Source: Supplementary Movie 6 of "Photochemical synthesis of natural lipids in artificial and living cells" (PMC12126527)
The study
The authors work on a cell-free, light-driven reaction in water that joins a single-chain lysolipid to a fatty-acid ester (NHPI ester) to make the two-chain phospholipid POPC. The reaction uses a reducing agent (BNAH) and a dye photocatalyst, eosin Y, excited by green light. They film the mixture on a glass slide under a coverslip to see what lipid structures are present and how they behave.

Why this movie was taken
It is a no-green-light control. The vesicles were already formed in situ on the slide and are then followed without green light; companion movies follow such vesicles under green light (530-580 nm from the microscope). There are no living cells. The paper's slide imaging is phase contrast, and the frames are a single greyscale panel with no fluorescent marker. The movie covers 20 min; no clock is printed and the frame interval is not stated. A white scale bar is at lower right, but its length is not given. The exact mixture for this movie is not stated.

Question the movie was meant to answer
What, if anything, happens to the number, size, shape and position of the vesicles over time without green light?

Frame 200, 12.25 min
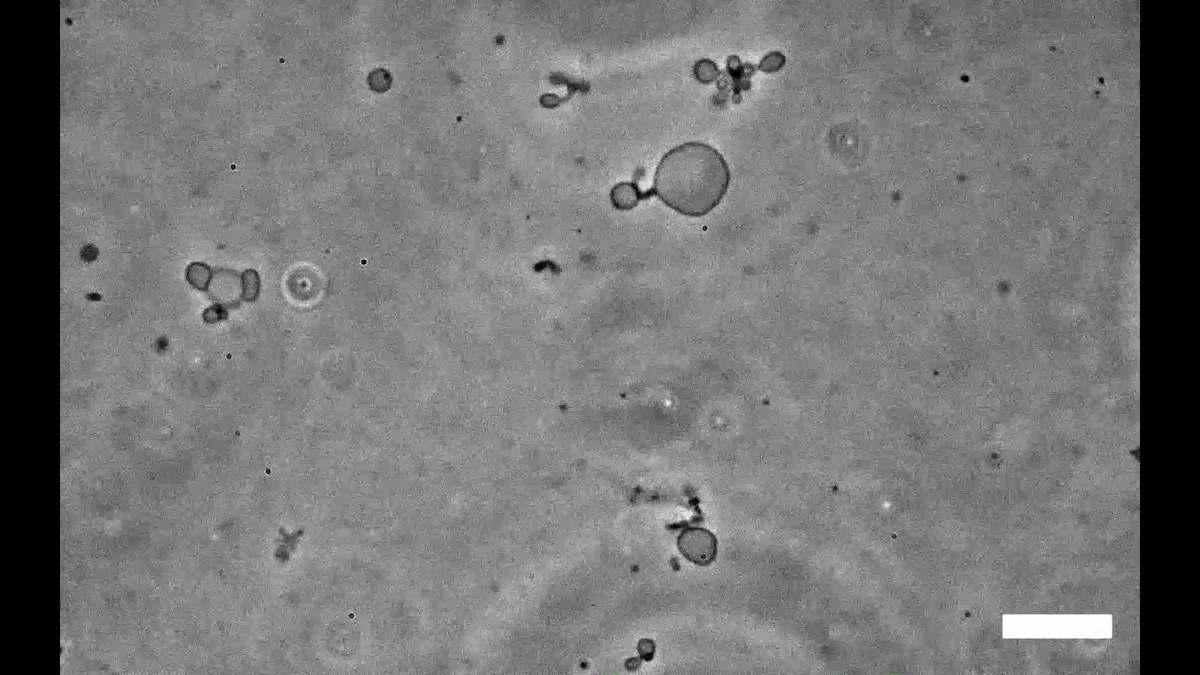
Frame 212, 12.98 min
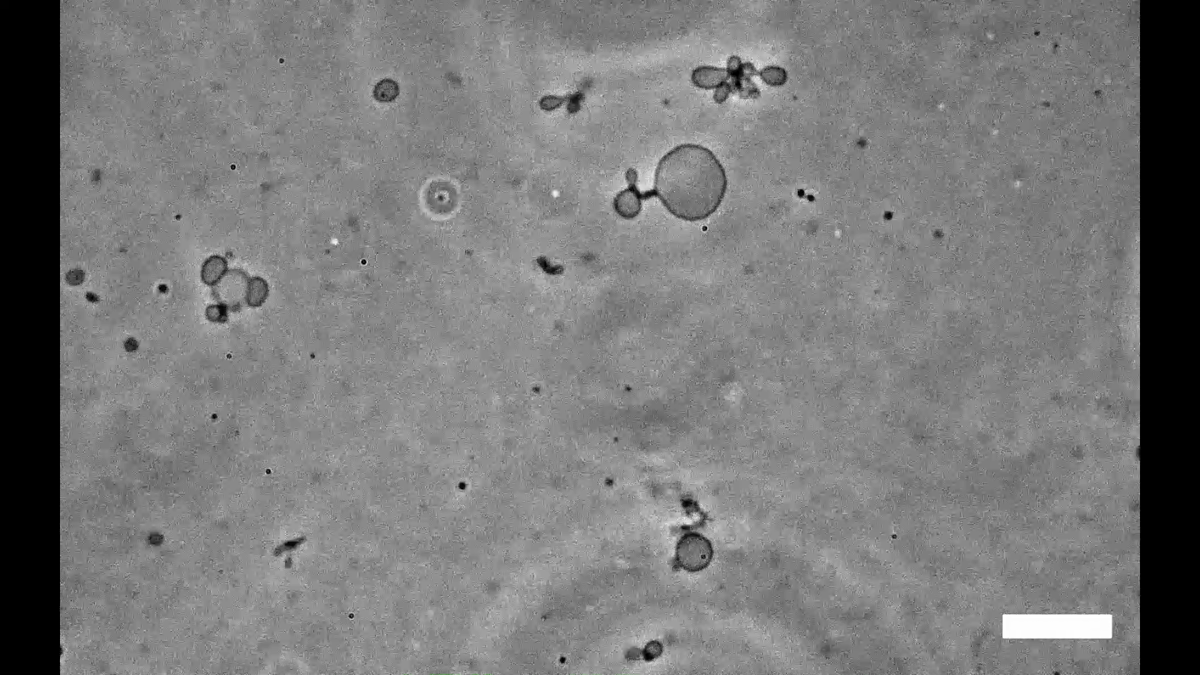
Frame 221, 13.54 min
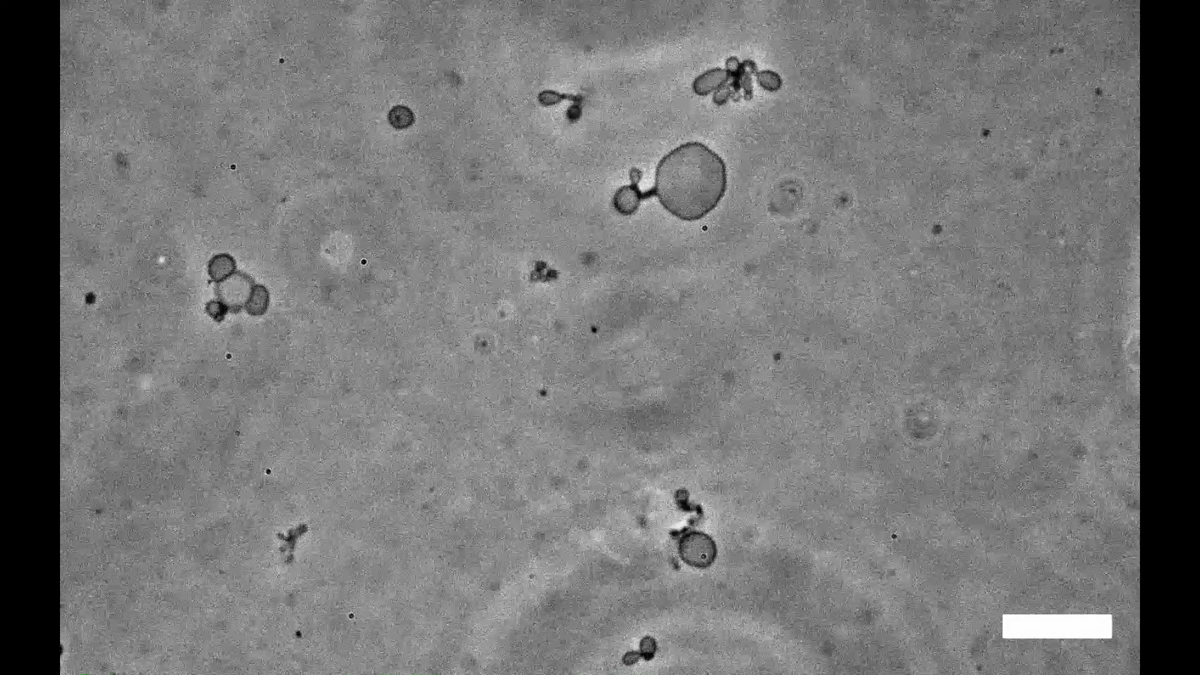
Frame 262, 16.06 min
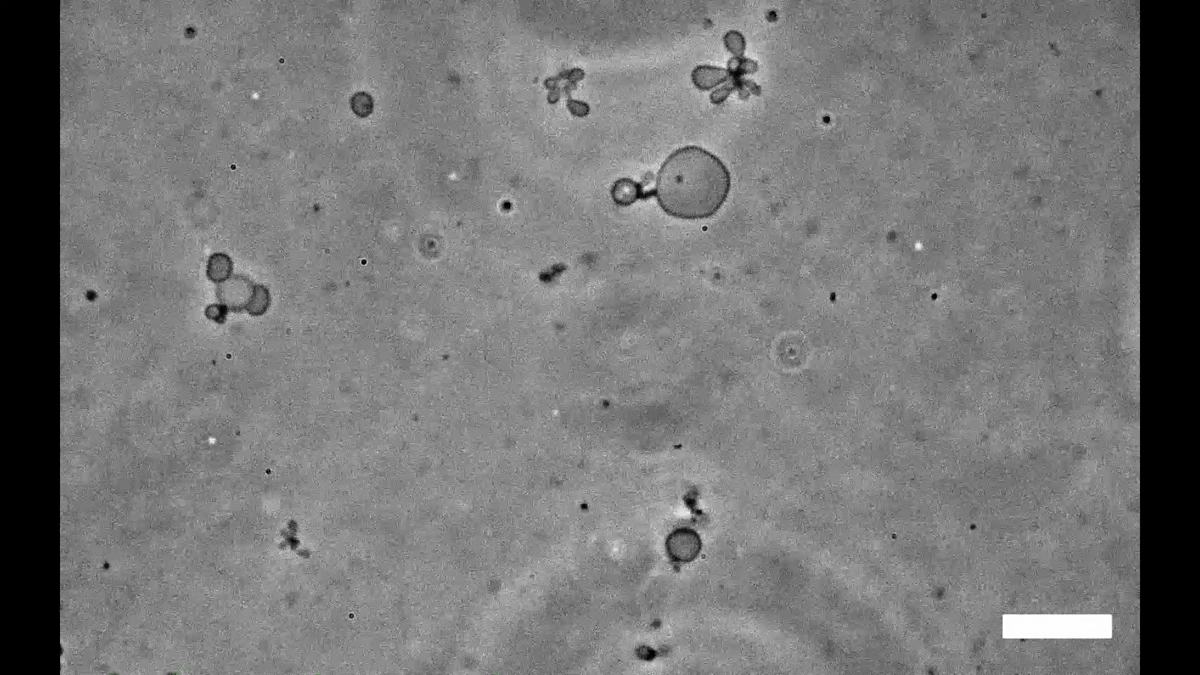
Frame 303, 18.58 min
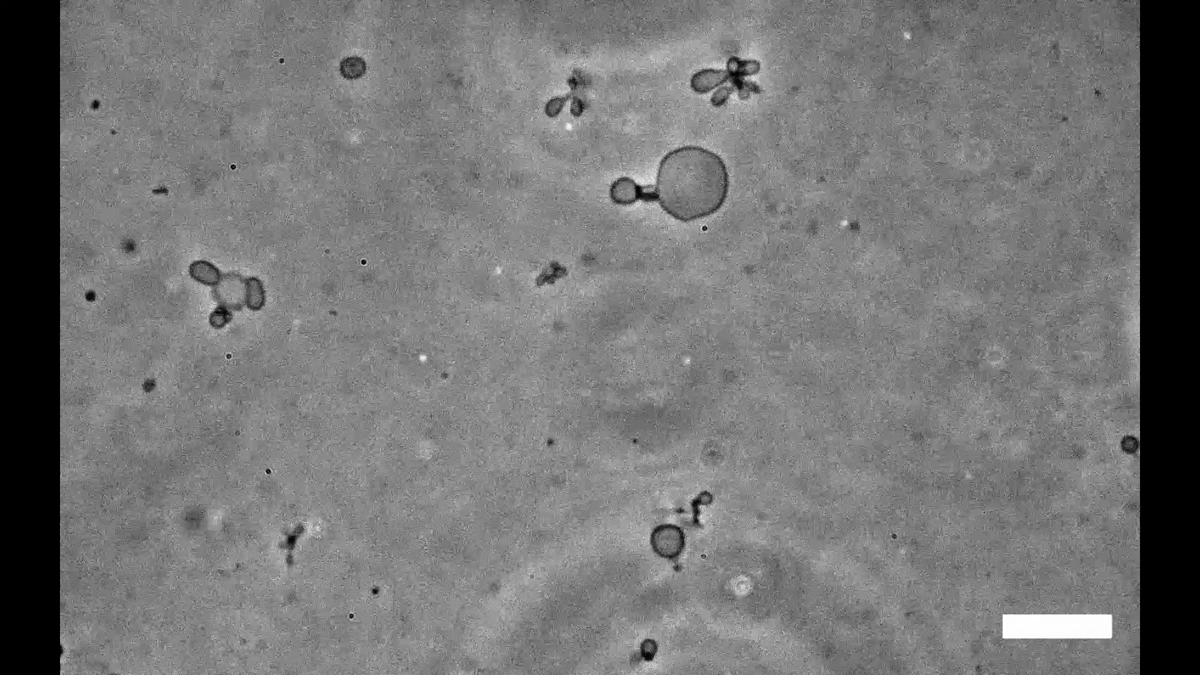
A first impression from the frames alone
A stalked vesicle abruptly and permanently becomes a pear opening broadly onto the core, without green light. Seen: at 12.25 min (just after refocusing) this lobe is round on a narrow stalk. By 12.55 min it is a pear, nearly twice as long and about as wide, on a broad base; the notes place the switch within one frame at about 12.3-12.4 min. It keeps that form to 20.00 min while other lobes only swing reversibly. Established: a neck can open, or a small vesicle can fuse with a larger one, by redistributing existing lipid. Inference: probable hemifusion or fusion with lipid at the stalk, or neck opening, perhaps triggered by the jolt seconds earlier. If so, lipid-rich junctions are primed to remodel, and topology can change without new POPC, which matters when attributing remodelling in lit movies to synthesis.

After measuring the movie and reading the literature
Stalked lipid vesicle abruptly becomes pear without light
In a control film with no green light, one small round lipid bubble hanging on a thin stalk turned, between two consecutive frames, into a pear about twice as long and stayed that way for the remaining 7.6 minutes; this single event is most simply a membrane neck opening or a tiny neighbour merging, but no test here can show which.

A cluster above the largest vesicle in this unlit control carries several lobes on thin stalks. Its left lobe is a round vesicle that swings on a stalk through the first 201 frames as sampled. In frame 202 it is a pear with a broad-looking base at the dark core, and it stays a pear to the end. Fitting the dark rim gives length 20.1 +/- 1.1 px in 19 frames before and 38.4 +/- 1.4 px in 25 well-constrained frames after, with width unchanged at about 19 px; all 34 fits after exceed all 27 before. So the first reader's observation is confirmed and dated to one interval of about 3.7 s. The base width itself was not measured. The bar's length is not given; if it is 20 um as in Supp. Fig. 9, whose companion movie has a bar of the same 109 px, the lobe goes from about 3.7 to 7.0 um (inference).

It is not a focus effect. Frame 199 is the only defocused frame in the movie, but the lobe is sharp and still round in frames 200 and 201, and drift is below half a pixel. A second vesicle lying behind is less likely, because one continuous rim without a septum survives many swings, but only a z-stack could exclude it.

What happened physically is inferred. One small lobe that touched the round vesicle before seems missing afterwards (three to two, by eye, in six chosen frames each). The simplest account is that the neck opened, or a small neighbour fused, using lipid already in the cluster. Against a tidy merger with that lobe, the fitted gains in area and volume are larger than it could supply, so the core, other lobes or fit error must contribute. Neck opening, hemifusion and fusion cannot be told apart without dyes. The jolt is a possible trigger, since an oval lobe also changed side lastingly between frames 198 and 201, but this is one event and one jolt.

No other movie offers a test: the other controls lack stalked vesicles in the frames sampled, and lit movies show different remodelling.

The paper uses this movie only to say that vesicles do not grow without light, and calls synthesis the likely cause of changes in lit movies. One local merger does not contradict that. It cautions only that a single shape switch is not by itself evidence of synthesis. Neck stability and opening are established theory, and the pear-to-stalked-sphere sequence is known in phospholipid-producing vesicles, in the opposite direction and far slower. The finding is real, but a single example of a known kind.

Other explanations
(a) A separate vesicle rotated into line behind the lobe: about 13%. For: lobes overlap and move in depth (the right lobe blurs out of the focal plane from frame 300), and the cluster had just been rearranged. Against: one unbroken rim with no resolved septum in the clear frames after (e.g. 202, 207, 209, 236), through swings of the pear. Needs a z-stack to exclude.
(b) A pear seen end-on before and side-on after: about 5%. Against: the round form with its side-view stalk persists through swings before 201.
(c) Focus, splice or compression artefact: about 2%. Against: the left lobe is sharp and round in 200 and 201, drift is nil, neighbours keep their form.
(d) New lipid synthesis (residual light or phase illumination): about 5%. Against: one lobe, one 3.7 s interval. Illumination is not documented frame by frame.
(e) Hemifusion with a septum below resolution: not separable from full opening.

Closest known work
Nearest opened: PMC10784401 (passages): multispherical vesicles joined by closed necks, stable against opening only with enough spontaneous curvature; short-lived neck openings are expected. Same: spheres on a narrow neck, with opening as a known instability. Differs: theory and other lipids, no photochemical system or jolt.
PMC6336860 (passages): vesicles making phospholipid go from pear with wide neck to sphere on thin neck to separation over 1200-1300 s, tied to synthesis. Same shapes; here the order is reversed, within 4 s, with the synthesis light off.
PMC12126527 (source; passages and figures opened): same vesicles; budding and division under light; this event not described in what was read.
PMC9224789 (passages): review; reversible budding with azobenzene lipids, driven by light switching.
Abstract only: PMC10761761, pore expansion or closure in fusion and budding; PMC10598287, lysolipid asymmetry drives budding.
Left as new: one unlit example in this photochemical POPC system.

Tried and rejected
Perpendicular width profile for neck width: ruined by touching lobes, so the neck width was never measured. Round-ring score over the whole movie: weak separation, AUC 0.77. Largest-vesicle diameter by threshold: unstable segmentation, not used. Fits that swallowed the neighbouring oval lobe (9 of 34) were dropped from the area and volume means. Drift, brightness step and focus as causes were rejected. The first reader's 'other lobes only swing reversibly' needs correction: the oval lobe changed side lastingly at frames 198-201, and the right stalked lobe leaves focus from frame 300; whether it detached cannot be told.

